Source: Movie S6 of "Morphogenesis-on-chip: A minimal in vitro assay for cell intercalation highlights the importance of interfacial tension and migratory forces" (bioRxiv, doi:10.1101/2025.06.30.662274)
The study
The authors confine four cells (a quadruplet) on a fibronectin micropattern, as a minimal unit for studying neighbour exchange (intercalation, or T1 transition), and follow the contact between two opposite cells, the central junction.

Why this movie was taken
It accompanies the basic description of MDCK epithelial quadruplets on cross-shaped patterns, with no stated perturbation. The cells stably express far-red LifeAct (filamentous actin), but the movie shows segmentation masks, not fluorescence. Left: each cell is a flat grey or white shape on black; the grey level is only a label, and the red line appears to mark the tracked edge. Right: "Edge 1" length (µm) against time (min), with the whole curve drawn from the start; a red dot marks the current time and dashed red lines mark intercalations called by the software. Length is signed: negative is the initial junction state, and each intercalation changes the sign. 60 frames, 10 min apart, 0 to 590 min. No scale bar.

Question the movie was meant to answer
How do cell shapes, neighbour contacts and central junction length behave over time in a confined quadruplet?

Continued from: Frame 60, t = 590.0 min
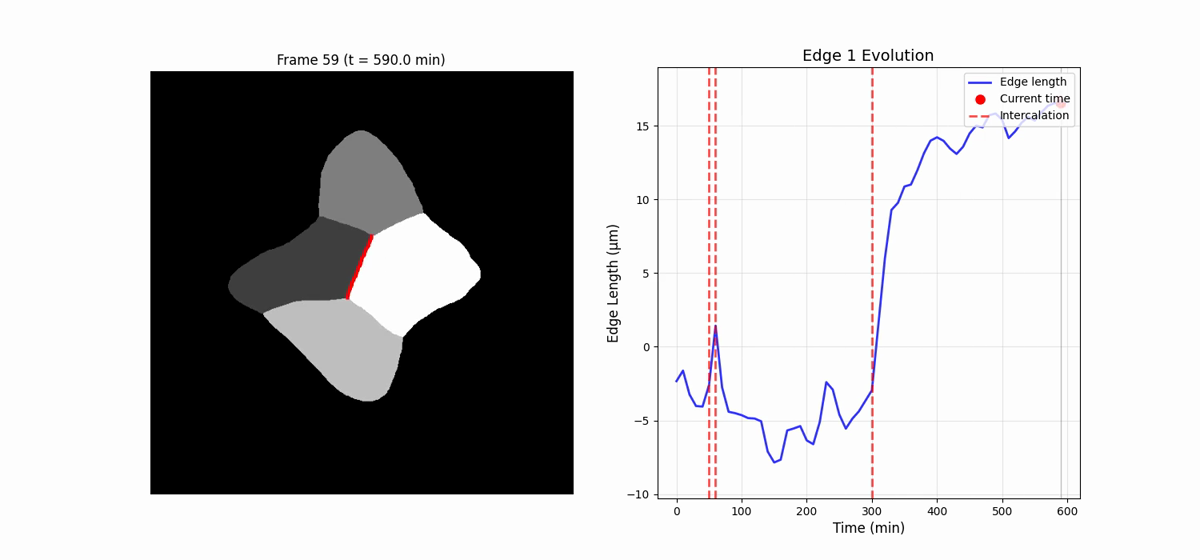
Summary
Four MDCK cells on a fibronectin cross form a small mechanical system. Each cell keeps its arm while cortical tension, cell-cell adhesion and spreading on the matrix probably set contact lengths; the masks show geometry, not these forces. The quadruplet starts near a four-way vertex, with upper and lower cells sharing a 2.3 µm junction. Left and right cells may touch at 60 min (1.4 µm), but by 70 min this is reversed. The original junction then fluctuates, reaching 7.8 µm at 150 min and 2.4 µm at 230 min. Meanwhile the upper and lower cells lose footprint and, from about 100 min, the right cell gains it. From 260 to 300 min the junction shrinks from 5.6 to 3 µm as the right cell advances, and by 310 min left and right cells have become neighbours. Their contact reaches 9.3 µm by 330 min as the lower cell's inner tip retreats, then lengthens more slowly to 14.2 µm by 400 min. It later fluctuates and reaches about 16.5 µm by 580 min, while the cells keep reshaping; the last frame repeats the mask before it.

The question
The movie answers clearly for this quadruplet, but only partly for quadruplets in general. Cell shapes remodel continuously while each cell keeps its arm. The central junction fluctuates by several µm, and neighbour identity changes only when it passes through the vertex. The frames at 0 and 220 min show the upper-lower contact, 310 min shows the new left-right contact, and 490 and 580 min show it long and maintained. The software marks three crossings (lines at 50, 60 and 300 min): the first two form one reversed excursion, possibly a segmentation error, since the companion LifeAct movie (Movie S5, apparently the same quadruplet) resolves no left-right contact then. The third lasts to the end, with about one frame of uncertainty in its timing. One group cannot give exchange frequency; the authors report at least one intercalation in 17 of 45 quadruplets. Masks cannot identify the cause.

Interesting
1. The upper and lower cells lose about 30-40% of their footprints by the exchange, while the right cell gains about 40%. LifeAct in the companion movie grows denser in the shrinking cells, and the upper cell later stands up as a rounded, refractile body. Contraction and height gain in the cells that separate, with neighbours spreading into the space, may drive the swap rather than the short junction alone. Confidence in the shape change is high, in the cause low. Height imaging and local control of contractility in one cell would test it.

2. The signed junction length changes by about 0.65 µm per 10 min from 260 to 300 min, by 4.5 µm in the interval containing the crossing, and by about 4 µm per 10 min from 310 to 330 min. The acceleration therefore cannot be assigned to the new contact alone: it may start as the old one collapses, while the lower cell re-extends, or only after it detaches. Confidence in the burst is high, in its cause low. Faster LifeAct and myosin imaging, with laser ablation of the short junction, would test it.

3. Before the exchange, the right cell's vertex ranges over about 5 µm along the junction, the left one over about 2 µm. Vertices may be controlled separately, perhaps by local actomyosin or right-cell traction. However, the companion LifeAct marks the left vertex strongly and the right one faintly, so part of the difference may be segmentation noise. Confidence is low to moderate. Vertex tracking with a junction marker and traction force microscopy would separate these.

